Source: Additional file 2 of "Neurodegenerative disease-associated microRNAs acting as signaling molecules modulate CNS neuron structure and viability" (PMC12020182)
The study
The authors ask whether microRNAs that are dysregulated in Alzheimer's disease can act from outside the cell as signalling molecules on cortical neurons, including through the RNA-sensing Toll-like receptors TLR7 and TLR8. They use mouse and human neuron cultures and mice.

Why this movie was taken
It is part of the live imaging of how neurons handle added microRNA. Primary cortical neurons from wild-type C57BL/6 mouse embryos, about 4 days in culture, were given Alexa488-labelled miR-124-5p (10 µg/mL, no transfection reagent) together with pHrodo Red Dextran (20 µg/mL), then mounted at once. Green: Alexa488-miR-124-5p. Red: pHrodo Red Dextran, used as an endosomal marker. Blue: Hoechst, nuclei. Green and red overlap appears yellow. Single panel; spinning disk confocal, 100X objective, stacks with 0.5 µm steps (whether this is a projection or one plane is not stated), 37 °C. One frame every 2 min for 4 h; printed clock is hours:minutes. No scale bar.

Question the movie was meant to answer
Where is the labelled microRNA over time, and how does its signal relate to that of the dextran?

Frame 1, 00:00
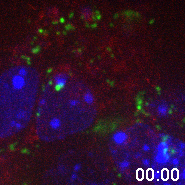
These are embryonic mouse cortical neurons, whose nuclei show the bright Hoechst chromocentres of clustered, AT-rich satellite DNA typical of mouse cells. Neurons continually take up fluid and surface-bound cargo by endocytosis, and endosomes acidify as they mature toward lysosomes. That route matters here because TLR7 and TLR8 sense RNA inside acidic endosomes. No transfection reagent was added, so the cells must handle miR-124-5p by themselves. Alexa488 should report the label in neutral or acidic places, whereas pHrodo dextran brightens mainly after reaching acidic compartments.

At the start, the microRNA is already concentrated in discrete puncta and short clusters, mostly between and around nuclei, with a few hazier patches. Dextran gives only a weak, diffuse signal with almost no distinct puncta, so there is little sign yet of acidic, dextran-loaded endosomes. The microRNA is therefore probably bound to cell surfaces or neurites, or held in early, weakly acidic vesicles; without a membrane marker, these cannot be separated. Some microRNA overlaps compact, intensely Hoechst-stained bodies at two nuclei. This could be entry into the nucleus, but also signal lying above or below it, or RNA stuck to condensed DNA from dying cells.

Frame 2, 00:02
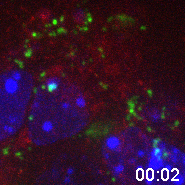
The neurons have hardly redistributed their miR-124-5p in these two minutes. Nearly all the puncta shift together with the nuclei, so this is drift of the field rather than vesicle transport. Relative to their neighbours, even the branched cluster between nuclei and the hazy patch beside it keep their place and shape. Freely moving endosomes can cover several micrometres in this time, so most of this microRNA is probably held at cell surfaces or neurites, or in vesicles that are tethered or moving little.

The one local difference is in the central nucleus, where the microRNA now overlaps more of the bright Hoechst body it previously bordered. One nearby Hoechst spot has also dimmed, suggesting a slight focus change, so the greater overlap need not mean the RNA moved into the nucleus. Dextran remains diffuse, with no clear bright puncta matching the microRNA, so acidic, dextran-loaded endosomes are still not evident.

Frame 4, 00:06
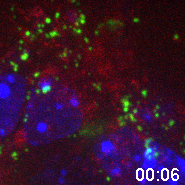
Some of the neurons' miR-124-5p is now moving independently of the field drift, so not all of it is fixed in place. The clearest mover is a lone punctum in the dim region away from the nuclei: it comes into view at 00:04 and has shifted by more than a quarter of a nuclear width at 00:06, while the nuclei hardly move. Among the puncta between the nuclei, a pair keeps together while shifting about a sixth of a nuclear width in those same two minutes, away from the branched RNA cluster and toward the upper group. The lower part of the branched cluster has also loosened into separate spots. This would fit vesicles carried along microtubules, but also surface-bound RNA sliding with a moving membrane. A focus change could separate spots too.

At the central nucleus, the microRNA again sits mainly against one edge of the Hoechst body. The greater overlap seen earlier was therefore temporary and gives no support for progressive entry.

Dextran remains mostly diffuse. A few microRNA puncta show slight dextran signal, barely above the surrounding haze, so delivery to acidic endosomes is still unproven.

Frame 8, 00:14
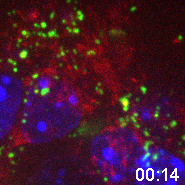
The neurons are probably now delivering dextran into acidifying compartments, and some of their miR-124-5p overlaps with it. The pHrodo signal has strengthened around and over the lower nucleus and in the cytoplasm between nuclei, as expected if endosomes are filling and acidifying, although it is still mostly haze. The clearest overlap is in the dense microRNA cluster, whose core gained dextran signal by 00:10 and kept it. This favours some RNA being inside endosomes, but stacked structures could also overlap. Most puncta still show little dextran, and in the dim region a dextran patch lies beside the microRNA rather than on it.

Two neighbouring puncta have drawn together into a short bar, consistent with vesicles meeting; fusion is not resolved. At the central nucleus, the microRNA and Hoechst body have separated into adjacent spots, further weakening the case for entry there. The lower nucleus shifted in the last two minutes, by movement or a focus change.

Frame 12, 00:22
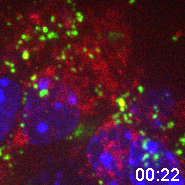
The lowest-right nucleus is turning or sliding beneath or above its miR-124-5p, which argues against that RNA being bound to its chromatin. Its edge and bright chromocentres shift past the puncta, bringing one chromocentre up against the branched cluster by 00:22, while the puncta largely keep their own arrangement. The RNA is therefore probably in cytoplasm or at the surface over or under this nucleus. Motor-driven nuclear rotation is known in other cells, but tilt or a focus change could contribute; Hoechst spots in the faint neighbouring nucleus also change places.

The short bar came apart by 00:18 into two puncta, so the earlier meeting was not lasting fusion. The isolated punctum and its dextran patch have swapped sides, showing that they are separate structures.

Dextran remains in the dense cluster's core, consistent with some RNA sharing an acidic compartment. Elsewhere it stays largely hazy, somewhat stronger around and across the lower nucleus, so most RNA still lacks a clear acidic-endosome signal.

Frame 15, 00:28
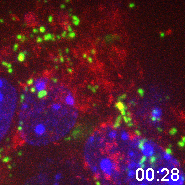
The neurons are still rearranging miR-124-5p locally, with no clear increase in its delivery to acidic compartments. Below the dense cluster, loose RNA spots have drawn into two diverging chains by 00:26 and stay that way. RNA strung along thin neurites or membrane folds would look like this, as would vesicles lined up on microtubules. Another punctum travels toward the lowest-right nucleus beyond the field drift, reaching a chromocentre at its edge by 00:28.

The isolated punctum and its dextran patch roam together, separating, overlapping at 00:26, then lying side by side again. They are probably carried on the same moving process, but remain separate structures.

In the faint neighbouring nucleus, a bright Hoechst body appears abruptly at 00:28 behind puncta that were already there. Chromatin therefore came into their line of sight, by nuclear turning or a focus change, rather than RNA entering the nucleus. Dextran persists in the dense cluster's core; elsewhere it remains mostly haze.

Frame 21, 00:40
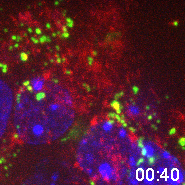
The lowest-right nucleus and a microRNA punctum are sliding past each other, which gives the clearest evidence so far that this RNA lies over or under the nucleus rather than in its chromatin. The punctum leaves the nuclear edge at 00:32, reaches the large chromocentre by 00:34, overlies it at 00:36 and sits at its far side by 00:40. A moving vesicle or surface-bound RNA would both fit; the net pace is slow for uninterrupted motor transport.

In the faint neighbouring nucleus, the Hoechst body behind the puncta is gone by 00:30 and another comes into view beside them, while the puncta stay, supporting nuclear turning or a focus change rather than RNA entry. Below the dense cluster, the two chains bunch together around 00:32 to 00:34, then respread along the lower nucleus's margin.

The isolated punctum and its dextran patch travel outward together, swapping sides and partly overlapping at 00:40. Dextran stays in the dense cluster and one rounded punctum, but compact perinuclear dextran patches largely lack RNA.

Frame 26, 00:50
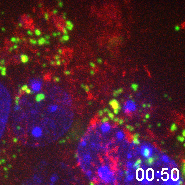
The neurons' dextran is now gathering into more defined structures, but miR-124-5p mostly does not follow it. Around and across the lower nucleus the pHrodo haze sharpens into compact, net-like patches, and similar patches emerge in the cytoplasm among the upper puncta. Near the faint neighbouring nucleus, a thin dextran-positive thread that was barely visible before brightens from about 00:46, with others beside it and without RNA. These could be tubular endosomes or lysosomes, although redistributed dye in mitochondria could look similar. Overlap persists in the dense cluster. The rounded punctum's dextran dips at 00:42 to 00:44 and then returns, so it has not lost its contact with an acidic compartment; the dip may only be a tilt or a focus change. The isolated punctum and its dextran patch separate again. Most RNA therefore remains outside clearly acidic, dextran-loaded compartments.

The punctum beside the lowest-right nucleus's large chromocentre stays at its edge until 00:48, then lies over it again by 00:50. This reversal fits back-and-forth sliding or nuclear turning rather than lasting chromatin binding. Meanwhile, the RNA chains below the dense cluster spread along the lower nucleus's margin, indicating continued local rearrangement.

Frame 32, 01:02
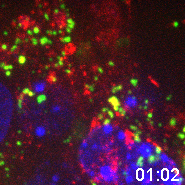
The neurons are concentrating dextran into brighter, better-defined compartments, and a few of these now touch or partly overlap miR-124-5p. The rounded, oval RNA punctum gains steadily until dextran fills most of it by 01:02, the clearest new overlap since the dense cluster's core. This fits RNA inside a filling or acidifying endosome. Among the upper puncta, a hazy dextran patch tightens from about 00:56 into a rounded, clustered body by 01:02, but this body lacks RNA. The patch above the central nucleus also sharpens, and its neighbouring punctum closes in to overlap its edge. Nearby RNA chains gain small dextran spots. Some RNA may be joining acidic endosomes, though contact between separate vesicles would look alike.

At the lowest-right nucleus, the RNA punctum lies over the chromocentre until 00:56, then slides off and reaches the nuclear margin by 01:02, leaving only a faint signal behind. This further argues against lasting chromatin binding.

Near the faint nucleus, a dextran thread shortens by 00:56, then becomes a moving rod without RNA, probably a tubular endosome or lysosome. The dense cluster keeps its overlap; most other RNA still lacks strong dextran.

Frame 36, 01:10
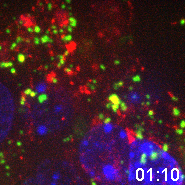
The neurons are still packing dextran into compact compartments and moving some of them, but RNA and dextran mostly meet at edges rather than mix. Among the upper puncta, the RNA-free dextran body loses its ring-like, paler centre by 01:06 and stays compact, consistent with clustered endosomes drawing together or filling.

The dextran rod travels outward, fastest around 01:06 to 01:08, until its leading end meets a miR-124-5p punctum. They remain end to end at 01:10, so this could be a docking or a passing contact; fusion is not shown. Similarly, the isolated punctum moves farther out while its dextran partner stretches into a trailing thread, perhaps along a shared neurite.

Loose RNA spots close up against the dense cluster by 01:10, enlarging it without clearly adding dextran. Haze over the lower nucleus fades, as does the faint nucleus's Hoechst body, so a focus change may contribute; the dextran patch between the two lower nuclei remains bright.

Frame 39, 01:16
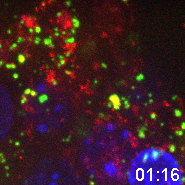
The lowest-right nucleus draws back from the neurons' perinuclear cytoplasm, or tilts through the imaged depth, while its overlying miR-124-5p moves much less. Its upper margin rounds and retreats, and Hoechst-bright chromatin slides beneath two RNA puncta, most clearly by 01:16. The stronger overlap therefore probably reflects nuclear movement rather than RNA entering chromatin. The adjoining lower nucleus fades over the same minutes, so a focus change may contribute.

The dextran rod and its RNA partner overlap along their edges at 01:12, lie apart by 01:14 and stay separate, so the contact was transient rather than lasting fusion. The isolated punctum disappears from view by 01:14, probably by moving out of the field or focus.

The dense RNA cluster sheds or separates from side spots but keeps its dextran-rich core, consistent with a persistent acidic compartment. In contrast, the RNA-free dextran body loosens at 01:16 and the patch between the lower nuclei weakens. Endosomes may be dispersing, but the same focus change could explain the loss, so it does not show reduced acidity.

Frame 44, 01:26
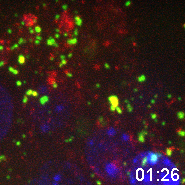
The neurons' RNA-free dextran is dispersing or leaving the imaged depth, while RNA puncta that already held dextran keep it. The compact body among the upper puncta, which had begun to loosen, breaks into faint spots and is nearly lost by 01:26. Dextran also fades beneath the upper bar-shaped RNA punctum and in the cytoplasmic net, whereas the oval punctum and dense cluster stay dextran-rich. Endosome dispersal or a focus change could explain the fading; general loss of the dye alone would not spare these two.

The lowest-right nucleus continues to retreat or tilt, but its two overlying miR-124-5p puncta now move with it and keep their spacing. They may therefore be in perinuclear cytoplasm that moves with the nucleus, though binding inside it cannot be excluded over these minutes. One stays over Hoechst-bright chromatin, while the other has less Hoechst behind it as the nucleus's shoulder recedes, so the images still show no progressive entry.

The dense RNA cluster pushes out or releases a short prong, visible at 01:20 and more distinct by 01:24, with little dextran in it. This could be a tubule or vesicle leaving an acidic core, or a neighbouring punctum reorienting. Near the lowest-right nucleus, two RNA puncta gain dextran along one edge, suggesting contact with acidic endosomes rather than full mixing.

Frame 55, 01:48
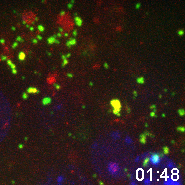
The neurons are gathering some miR-124-5p puncta into tighter groups, with little gain in dextran overlap. Between 01:36 and 01:40 a lone punctum moves about a seventh of a nuclear width to the end of a two-spot bar, mostly in one two-minute step, making a three-spot chain that lasts. This short step could be motor transport along a neurite or microtubule, or movement of surface-bound RNA. Nearby, two dextran-positive puncta close up by 01:36 and stay joined, consistent with endosome docking or fusion, which this resolution cannot separate. Far from the nuclei, a punctum comes back into view near where the isolated one was lost, so that loss was probably movement out of the field or focus.

The dense cluster's two prongs draw into one short tail by 01:44, so the prong did not lead to visible release. Dextran edges beside the puncta near the lowest-right nucleus are lost, supporting brief contact. The oval punctum stays dextran-rich, but the large dextran bodies still largely exclude RNA.

One RNA punctum remains over the same chromocentre throughout, so nuclear association is harder to dismiss, although perinuclear anchoring would look alike. Hoechst fades in the central and lower nuclei while the lowest-right chromocentre stays bright, so these nuclei are probably leaving the imaged depth rather than bleaching.

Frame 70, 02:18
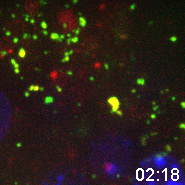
The lowest-right nucleus and its overlying miR-124-5p part company, so the long overlap noted earlier no longer suggests stable chromatin binding. RNA still covers the large chromocentre at 02:04, thins by 02:08, and by 02:18 leaves the chromocentre bare, with only a faint arc at the nuclear edge. Neighbouring RNA puncta dim too, so sliding or tilting out of focus is more likely than RNA breakdown. In the adjoining lower nucleus, a dextran patch similarly shifts off a chromocentre by 02:08, placing that compartment over or under the nucleus.

The two dextran-positive puncta that looked joined resolve into separate spots from about 01:58, which argues against their having fused; the three-spot chain persists. Between the upper puncta and the dense cluster, a hazy dextran patch condenses into a compact spot beside an RNA punctum without merging, probably an endosome filling or acidifying. The dense cluster's tail forks, then keeps a dextran-containing side spot by 02:18.

The brightest dextran bodies still lack RNA, but about two-thirds of RNA puncta now carry a local, mostly weak dextran peak, compared with about one in six at 01:16. Much of this gain comes from the surrounding haze clearing, so it may be older overlap becoming visible as well as new delivery.

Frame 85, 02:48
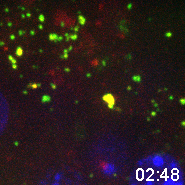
The neurons hold most of their miR-124-5p in place over this half hour, and only a few compartments change. The two separate dextran-positive puncta end as one RNA-bright spot rich in dextran, with a faint dextran-tinged flank where its partner was. The partner's RNA signal fades from about 02:24 while some dextran remains. This fits RNA label being lost or diluted in an acidic endosome, but bleaching or a slight focus change could also explain it.

The compact RNA-free dextran body nearby loosens into haze, mostly by 02:32, so its endosomes are probably dispersing or leaving the focal depth. Far from the nuclei, a hazy RNA patch emerges by 02:38 beside a dextran spot without mixing with it. The dense cluster keeps its dextran-rich core, though its side spot fades in place, with no visible release.

At the lowest-right nucleus, the last RNA arc and nearby puncta disappear. The large chromocentre stays bare, further evidence against lasting chromatin binding. The three-spot chain persists, suggesting a stably anchored RNA group.

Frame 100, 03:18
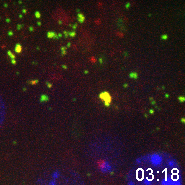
The neurons have largely settled, with most miR-124-5p puncta shifting together with the field. The three-spot chain and the dense, dextran-rich cluster persist, so these RNA groups are probably anchored or held in slow-moving compartments.

The clearest local change is in the mixed RNA-dextran spot among the upper puncta. Its RNA-bright core weakens by about 02:58 while dextran remains, leaving a dextran-dominated centre with RNA mainly on one flank. This continues the earlier trend and fits label loss or dilution in an acidic endosome, or separation of adjoining vesicles. Other RNA puncta dim too, so bleaching or focus may contribute. The large oval punctum keeps its strong dextran signal, and the chain keeps a weaker one, so both probably include acidic compartments. Across the other puncta, small dextran gains and losses roughly balance, with no new wave of delivery.

Far from the nuclei, one RNA punctum creeps gradually against the field drift, much slower than typical motor transport. The compact dextran spot still sits beside its RNA neighbour without mixing, and the lowest-right nucleus's large chromocentre stays free of RNA.

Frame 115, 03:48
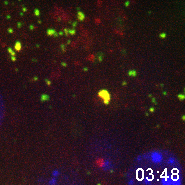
The neurons' mixed RNA-dextran compartment among the upper puncta loses its dextran, while miR-124-5p stays on its flank. The dextran-dominated centre fades steadily, most of it by about 03:38, and only a trace remains by 03:48. The neighbouring punctum keeps its dextran-tinged edge, so bleaching or a field-wide focus change is not the likely main cause. Two adjoining vesicles moving apart, with the dextran-rich one leaving the focal depth, would fit; so would loss of acidity or dextran. The surviving flank weakens the earlier idea that RNA label was simply being destroyed in one shared acidic endosome.

Just below it, a large RNA punctum creeps against the field drift by only a small fraction of a nuclear width, too slowly for sustained motor transport. The three-spot chain and dense, dextran-rich cluster persist. At the lower nucleus, the dextran patch and Hoechst body separate further, supporting a compartment outside chromatin. Most RNA still shows no new delivery to acidic endosomes.

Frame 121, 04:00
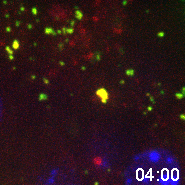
The neurons have reached a near-standstill in handling miR-124-5p. Over these 12 minutes, almost every RNA punctum shifts only with the field, and the chains and dense cluster keep their shape, as expected for RNA that is anchored or held in slow compartments.

Dextran compartments change slightly more. One RNA-free patch among the upper cytoplasmic haze lags behind the drift and brightens, probably a small acidic endosome moving or refilling. The patch beside the lower nucleus stays compact, next to the Hoechst body and without RNA.

After four hours, strong overlap is clearest in the dense cluster and the oval punctum, both lasting. Most of the other remaining puncta, about four-fifths of all those in view, now carry at least a weak local dextran peak, whereas almost none did at the start. Bleed-through alone would have been present from the start, and the bright punctum beside the central nucleus has far less dextran than the oval, so much of this overlap is probably real. RNA without a clear peak could sit in vesicles that are weakly acidic or received no dextran, or at the surface. No lasting entry into nuclei was seen, and TLR7/8 engagement is not tested here.

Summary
Cortical neurons take up fluid and bound cargo by endocytosis, and pHrodo dextran brightens as those compartments acidify. At 00:00, miR-124-5p was already in puncta, while dextran was mostly haze. The RNA was therefore probably held at cell surfaces, on neurites or in early vesicles. By 00:14 to 00:22 the dense RNA cluster had gained a dextran-rich core. The haze peaked at about 00:35 to 00:40. From about 00:50 to 01:10 the neurons gathered dextran into compact bodies, most of them without RNA, while the oval RNA punctum became dextran-rich by 01:02 and stayed so. Some vesicles and dextran rods moved, but their contacts with RNA were often brief, and no fusion was resolved.

After about 01:16 many RNA-free dextran bodies and most nuclei faded, while the lowest-right nucleus stayed bright. Change in imaged depth is therefore likelier than bleaching, and falling dextran need not mean lost acidity. RNA puncta then moved mostly together, the upper ones shifting slowly relative to the lowest-right nucleus. By 04:00 the cluster had condensed into a compact, dextran-rich body. RNA over nuclei slid off or kept its place as chromatin shifted or faded.

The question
The movie answers this partly. Labelled miR-124-5p stayed mainly in discrete puncta between, around, over or under the nuclei for four hours, with no lasting nuclear entry seen. Its overlap with dextran grew: almost no RNA puncta had a local dextran peak at 00:00, about one in six at 01:16, two-thirds at 02:18 and four-fifths of those left at 04:00. Most peaks were weak and emerged partly because the haze cleared. Overlap was strong and lasting in a minority, chiefly the dense cluster from 00:14 and the oval punctum from 01:02. The 01:10 frame shows the other pattern, bright RNA-free dextran bodies beside RNA. Some RNA is therefore probably in acidic endosomes. In the study's dye-only movie, Alexa488 ester formed no comparable puncta although dextran-filled compartments appeared, so the puncta depend on the RNA. In earlier work, two other labelled microRNAs reached dextran-positive endosomes and co-localised with TLR7 in cortical neurons within 4 h (PMC8626928). Without a membrane marker or known optical section, this movie cannot fully separate uptake from surface binding, or show TLR7/8 engagement.

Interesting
1. Many RNA puncta stay sharp while nuclei fade, including the bright one beside the central nucleus at 02:18 and 04:00. They may lie at another depth, even on the culture substrate, which could explain their stillness. Moderately sure of the depth difference, unsure of the substrate. Test: membrane label with full z-stacks, cell-free coated dishes and an extracellular quencher.

2. Large RNA puncta differ in dextran: from 01:02 the oval is dextran-rich while the one beside the central nucleus has far less. With almost no dextran signal at any RNA at 00:00, this argues against bleed-through alone and suggests separate compartments or stages of maturation. Moderately sure, as saturation could mislead. Test: single-label controls, Rab5, Rab7 and LAMP1 markers, and bafilomycin.

3. The dense cluster changes from a branched chain into a compact, dextran-rich body. This could be endosome clustering and maturation, or RNA aggregates being internalised. Fairly sure of compaction, unsure of mechanism. Test: correlative electron microscopy, with dynamin or actin inhibition.

